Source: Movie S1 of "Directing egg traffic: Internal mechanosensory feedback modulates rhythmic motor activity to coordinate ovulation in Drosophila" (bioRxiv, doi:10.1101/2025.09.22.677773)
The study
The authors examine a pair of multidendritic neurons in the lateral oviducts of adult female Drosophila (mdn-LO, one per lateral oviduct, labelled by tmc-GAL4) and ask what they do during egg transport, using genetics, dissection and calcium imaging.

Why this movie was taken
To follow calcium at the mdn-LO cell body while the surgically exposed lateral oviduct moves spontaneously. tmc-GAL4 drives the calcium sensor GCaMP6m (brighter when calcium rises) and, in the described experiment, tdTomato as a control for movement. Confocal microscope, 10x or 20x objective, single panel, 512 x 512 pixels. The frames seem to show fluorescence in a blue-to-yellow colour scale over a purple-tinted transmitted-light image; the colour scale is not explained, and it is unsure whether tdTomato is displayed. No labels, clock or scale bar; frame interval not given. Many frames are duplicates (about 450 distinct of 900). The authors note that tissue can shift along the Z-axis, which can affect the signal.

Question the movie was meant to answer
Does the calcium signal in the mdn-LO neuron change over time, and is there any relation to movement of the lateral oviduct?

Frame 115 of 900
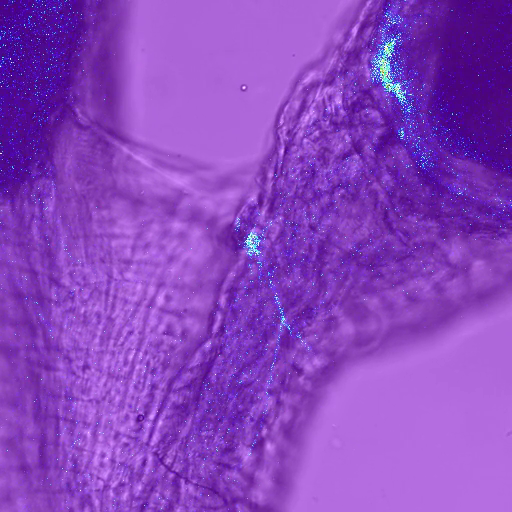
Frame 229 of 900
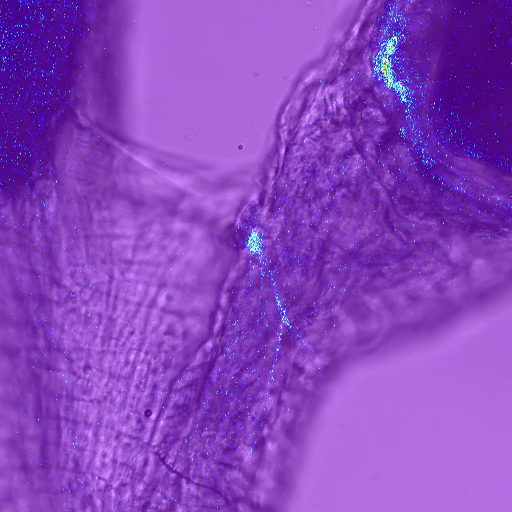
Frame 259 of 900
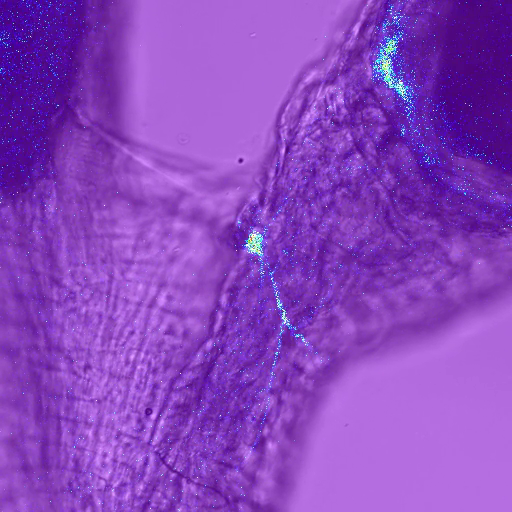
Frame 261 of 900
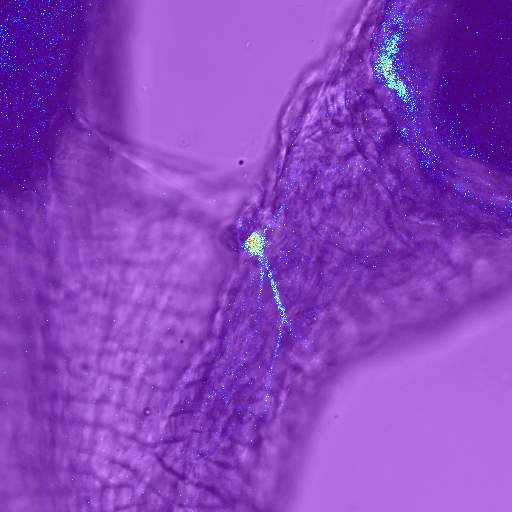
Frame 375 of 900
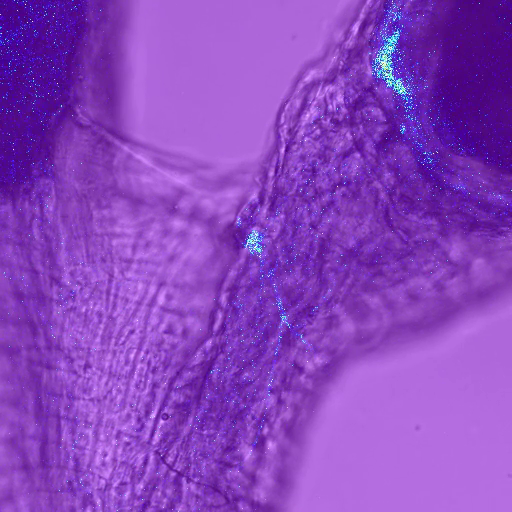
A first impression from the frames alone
Movement may be gated by the calcium rhythm: rises occur without movement, but most movements fall near a rise. From the notes: movements near 79, 137-141, 211, 261, 403, 675 and 785 all fall close to calcium peaks near 85, 141, 209, 257, 405, 673 and 785. Both large compressions begin during a rise. Many rises have no movement. Inference: each cycle may open a window in which contraction can happen but need not, or a shared oscillator may reach the neuron every cycle and the muscle only sometimes. The twitches near 157, 183 and 243 fit less well, and chance is not excluded with so few large movements.

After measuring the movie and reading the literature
Oviduct neuron's calcium rises without visible movement
In one fly oviduct neuron, 5 of 14 calcium rises came with no measured twitch; the twitches that did occur tended to fall near rises, but too few and too loosely to show that the rhythm permits movement.

Gating is not shown. It needs many preparations, a muscle or force signal, and manipulation of the neuron; none is available, and the one test possible here is fragile. Nine of 12 chosen movement onsets fall within 8 frames (3.5 s) of a rise, against about four by chance (p=0.003, chosen after seeing the data). Other thresholds and groupings give p from 0.005 to 0.48, and windows from the paper's tdTomato-subtracted trace give 0.085-0.45.

What is seen is a calcium rhythm in one mdn-LO neuron, with a period near 48-52 file frames, or 21-22 s by the stamps in Fig. 4B. When the soma leaves focus near frame 425, other branches carry similar rises to about 787. Of 14 separable rises, 5 have no measured twitch, 2 have tiny ones and 7 have clear movement. For two of the five, at about 131 and 155 s, Fig. 4B shows flat tdTomato, so these are not focus changes.

Stillness has limits. At rise 303 displacement matches the null; at 358 it slightly exceeds it in two tiles; at 620 it exceeds neighbouring nulls in most. One wall tile correlates with calcium at r=-0.44 late in the movie, and the measure returned only 0.16-0.69 px for the real twitch at 137. Small contractions or tension could therefore still drive the neuron.

Order is mixed. Eight of 12 onsets follow a rise, one coincides, three precede, and four begin at or near baseline calcium. Among seven rises with movement, only three lead by more than one sample. The first reader's claim that both compressions begin during a rise needs correcting: at 403 calcium and movement are inseparable, and the second event opens with a jerk at 769-773, before the sustained rise, though its main egg advance falls within it.

In this recording, then, rises do not need visible movement, which sits badly with a simple reading of 'in phase with muscle contraction'. The cause is untested. A drive shared with ILP7 motoneurons, which oscillate at ~0.040 Hz in the same paper, is possible; undetected tension is at least as likely. The nearest opened result is the C. elegans egg-laying circuit, where 34% of VC transients coincide with egg release; fly reproductive muscles also have independent rhythms.

The paper plots the two decisive rises without a remark I could find and leaves the second half unplotted. No opened movie repeats the experiment. Recording mdn-LO calcium, tdTomato and muscle force while contraction is blocked would decide: a rhythm that survives is not feedback.

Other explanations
1. Undetected contraction or tension (the authors' mechanosensory view), 0.4. For: twitches at 157, 243, 769 are followed within 2.6-3.5 s by a rise; slight displacement at 358 and 620; r up to -0.44 in one late tile. Against: rise 303 shows nothing beyond null, and 3 of 7 rises lead movement.
2. Gating by the rhythm (the first reader's idea), 0.1. For: 9 of 12 onsets within 8 frames. Against: 4 of 12 begin at baseline; the second compression is preceded by a jerk; conservative tests are not significant.
3. Rhythm intrinsic to mdn-LO or driven by octopamine, 0.15; untested.
4. Chance alone for the association, 0.3; this can coexist with any source of the rhythm.
5. Focus artefact: explains much of the sharp spikes at movements, where tdTomato spikes too; below 0.05 for the two slow rises with flat tdTomato; about 0.1 for the late rises, which have no tdTomato trace.

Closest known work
Nearest opened: PMC5142809 (passages). In C. elegans every egg release had a VC transient, but 34% of VC transients had an egg release; activity is phased with locomotion. Same: reproductive neuron transients outnumber motor events. Differs: worm motor neurons, many events. PMC1526757 (opened, a check, passages): fly genital-tract organs have independent myogenic rhythms, sheath bouts ~1.1/min, oviduct contractions random relative to the spermatheca. Differs: no neuron calcium. PMC10917510 and PMC3396843 were seen in search only. What is left as new: in one mdn-LO neuron, 5 of 14 rises with no measured twitch, and the rhythm continuing after the published trace ends. Seven searches of openly licensed papers found no report of it.

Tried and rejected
Focus or drift for all rises: rejected for 2 rises with flat tdTomato; less firmly for late ones. Global brightness: the egg rim declines steadily with no visible 22 s cycle. Strict 'each movement follows a rise': rejected, 3 of 12 precede and 4 of 12 begin at baseline. Strict 'each rise follows movement': not supported, 5 of 14 have none measured. Sub-pixel movement: not excluded. The first motion script failed on a library argument and was replaced.

